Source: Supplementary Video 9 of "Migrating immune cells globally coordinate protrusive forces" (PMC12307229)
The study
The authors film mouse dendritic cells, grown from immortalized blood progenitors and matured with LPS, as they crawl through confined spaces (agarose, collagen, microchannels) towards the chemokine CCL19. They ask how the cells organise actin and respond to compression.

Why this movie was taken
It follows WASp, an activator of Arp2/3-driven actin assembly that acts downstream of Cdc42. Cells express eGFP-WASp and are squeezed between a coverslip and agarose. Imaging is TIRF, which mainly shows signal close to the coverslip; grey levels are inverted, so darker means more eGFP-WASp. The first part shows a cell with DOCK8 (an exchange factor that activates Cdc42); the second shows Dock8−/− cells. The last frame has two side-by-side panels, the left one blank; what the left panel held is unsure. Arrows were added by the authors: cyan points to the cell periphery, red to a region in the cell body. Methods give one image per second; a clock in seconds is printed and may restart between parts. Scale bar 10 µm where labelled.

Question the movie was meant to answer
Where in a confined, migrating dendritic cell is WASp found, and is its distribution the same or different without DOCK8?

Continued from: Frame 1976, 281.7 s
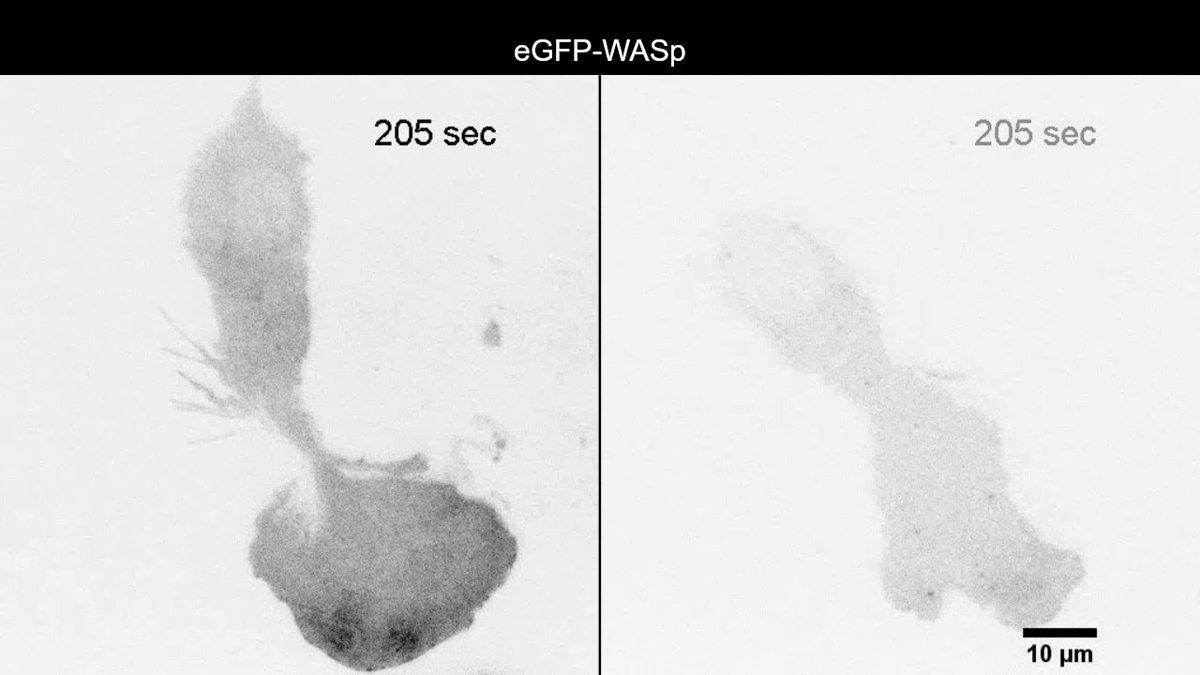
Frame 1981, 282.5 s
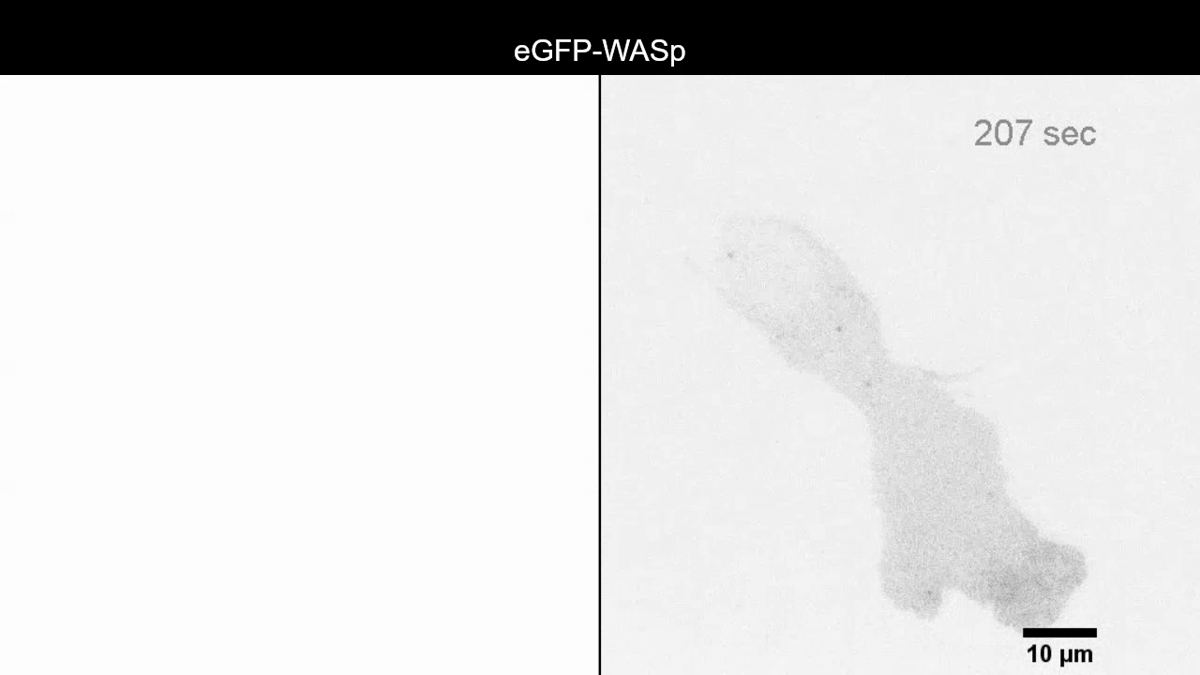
The second DOCK8-deficient cell barely changes shape between 205 and 207 s on the printed clock, but its WASp shifts at the front within those two seconds. A mottled eGFP-WASp patch becomes clearer inside the larger of its two front lobes, while the lobe edge stays put; a punctum persists in the smaller lobe. A few isolated puncta lie in the neck and around the presumed nucleus. The one toward the rear has been there since at least 193 s, so WASp can hold a spot at the cell body for more than ten seconds without DOCK8, probably through other inputs. These scattered spots still do not form a cluster like the first cell's.

The brighter cell's panel is now blank, most likely because its recording ended, so this says nothing about that cell's fate. Over its roughly 205 s of visible recording, it repeatedly enriched WASp at its front without building a lasting central pool. This supports a selective role for DOCK8 in central WASp, although few cells are shown and actin is not imaged.

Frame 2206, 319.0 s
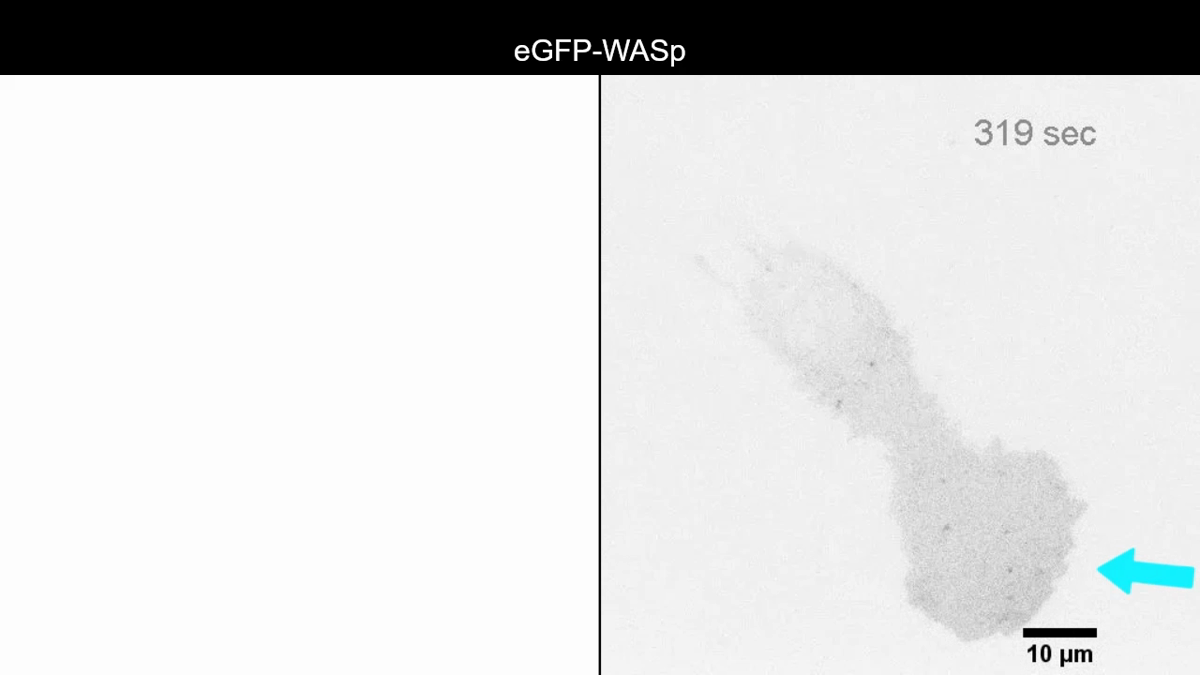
The second DOCK8-deficient cell resolves two fronts into one, then draws its body up behind it. By the printed clock, the larger lobe swells sideways by 225 s while the smaller shrinks and is absorbed by about 263 s. The front then broadens but hardly advances, while the presumed nucleus moves forward about 5-7 µm over the whole interval, so the cell shortens. Fibres trailing from the rear and the shrinking spikes on the neck fit retraction, probably myosin-driven.

eGFP-WASp condenses into a dense patch in the winning lobe at about 219-225 s, lies in a band behind its leading margin at 245 s, and breaks into puncta near the edge by 263 s. By 319 s only scattered puncta remain, as the margin stalls and becomes jagged. This dimmer cell, too, can therefore recruit WASp strongly at the front without DOCK8.

A few puncta stay visible beside and just ahead of the presumed nucleus through the interval, with two or three clear ones at 281 s and at 319 s. Central recruitment is thus not abolished, but the puncta stay separate and build no dense cluster like the first cell's.

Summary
Dendritic cells confined under agarose crawl by extending lobes, choosing between them, and pulling the body forward. WASp, once activated, switches on Arp2/3 actin assembly; here only its location is seen.

In the DOCK8-containing cell, rival lobes resolve into one from about 43 s, split by 185 s, and resolve again by about 307 s; measured against its neighbours, the body moves forward throughout. WASp puncta come and go in the protruding lobes, while a cluster ahead of the presumed nucleus travels with the body. It is dense in the first minute, pales around 140-165 s, peaks near 400 s, loosens from about 450 s and is reduced to scattered puncta for the last two minutes.

After the clock restarts, the brighter DOCK8-deficient cell has WASp at its front from the first image, builds a rim by 53 s, shifts enrichment along its margin within seconds, and consolidates its front by 205 s, while its body hardly moves. The dimmer cell advances, merges two lobes by about 263 s, and recruits WASp at its front at 219-263 s. Neither builds a lasting central cluster.

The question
With DOCK8, WASp is found in two places: brief puncta or streaks in the leading lobe, and a long-lived but variable pool near the presumed nucleus (1 s and 400 s; thinned at 599 s). Without DOCK8, peripheral WASp remains (115 and 149 s), but the body shows only separate puncta, some lasting more than ten seconds (163-177 s in the brighter cell, 193-211 s in the dimmer one). The distribution therefore differs, mainly at the cell body. Companion movies from the same study agree: a DOCK8-containing cell carries dense actin just ahead of its stained nucleus for many minutes, while the DOCK8-deficient cells shown lack it.

The movie answers this partly. The contrast is visible, but it rests on one cell against two, recorded for different lengths and at different brightness. In its last two minutes the first cell's pool covers about 1 µm², no more than in the brighter mutant, and the mutants are filmed for only about 3.5 and 5.5 minutes. TIRF misses WASp away from the coverslip, and mutant bodies look fainter than their lobes, so looser contact could contribute. Actin and Cdc42 activity are not shown.

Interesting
First, WASp at the mutant knob comes in rounds: a rim is strong at about 93, 115 and 136 s, and after the last two peaks the tip advances up to about 1 µm over several seconds. This could reflect excitable local signalling independent of DOCK8. I am fairly sure of the turnover, less of the regular timing, which rests on one knob partly covered by the arrow; faster imaging with actin and active-Cdc42 reporters would test it.

Second, the DOCK8-containing cell's central pool waxes, wanes and finally thins while the cell keeps migrating and its overall signal hardly falls. The pool might track local compression rather than be needed continuously for movement. This is tentative; varying agarose stiffness or pressing on cells while imaging WASp and cell height would test it.

Third, the brighter mutant's peripheral WASp looks stronger than the DOCK8-containing cell's. Without DOCK8, freed WASp or Cdc42 might shift to the front; in zebrafish neutrophils, inhibiting Cdc42 or lowering WASP moves actin from a central network to the leading edge [PMC12889812, a preprint]. Confidence is low, because expression and contact may differ and the dimmer mutant shows it less; comparing many expression-matched cells, with DOCK8 restored, would test it.

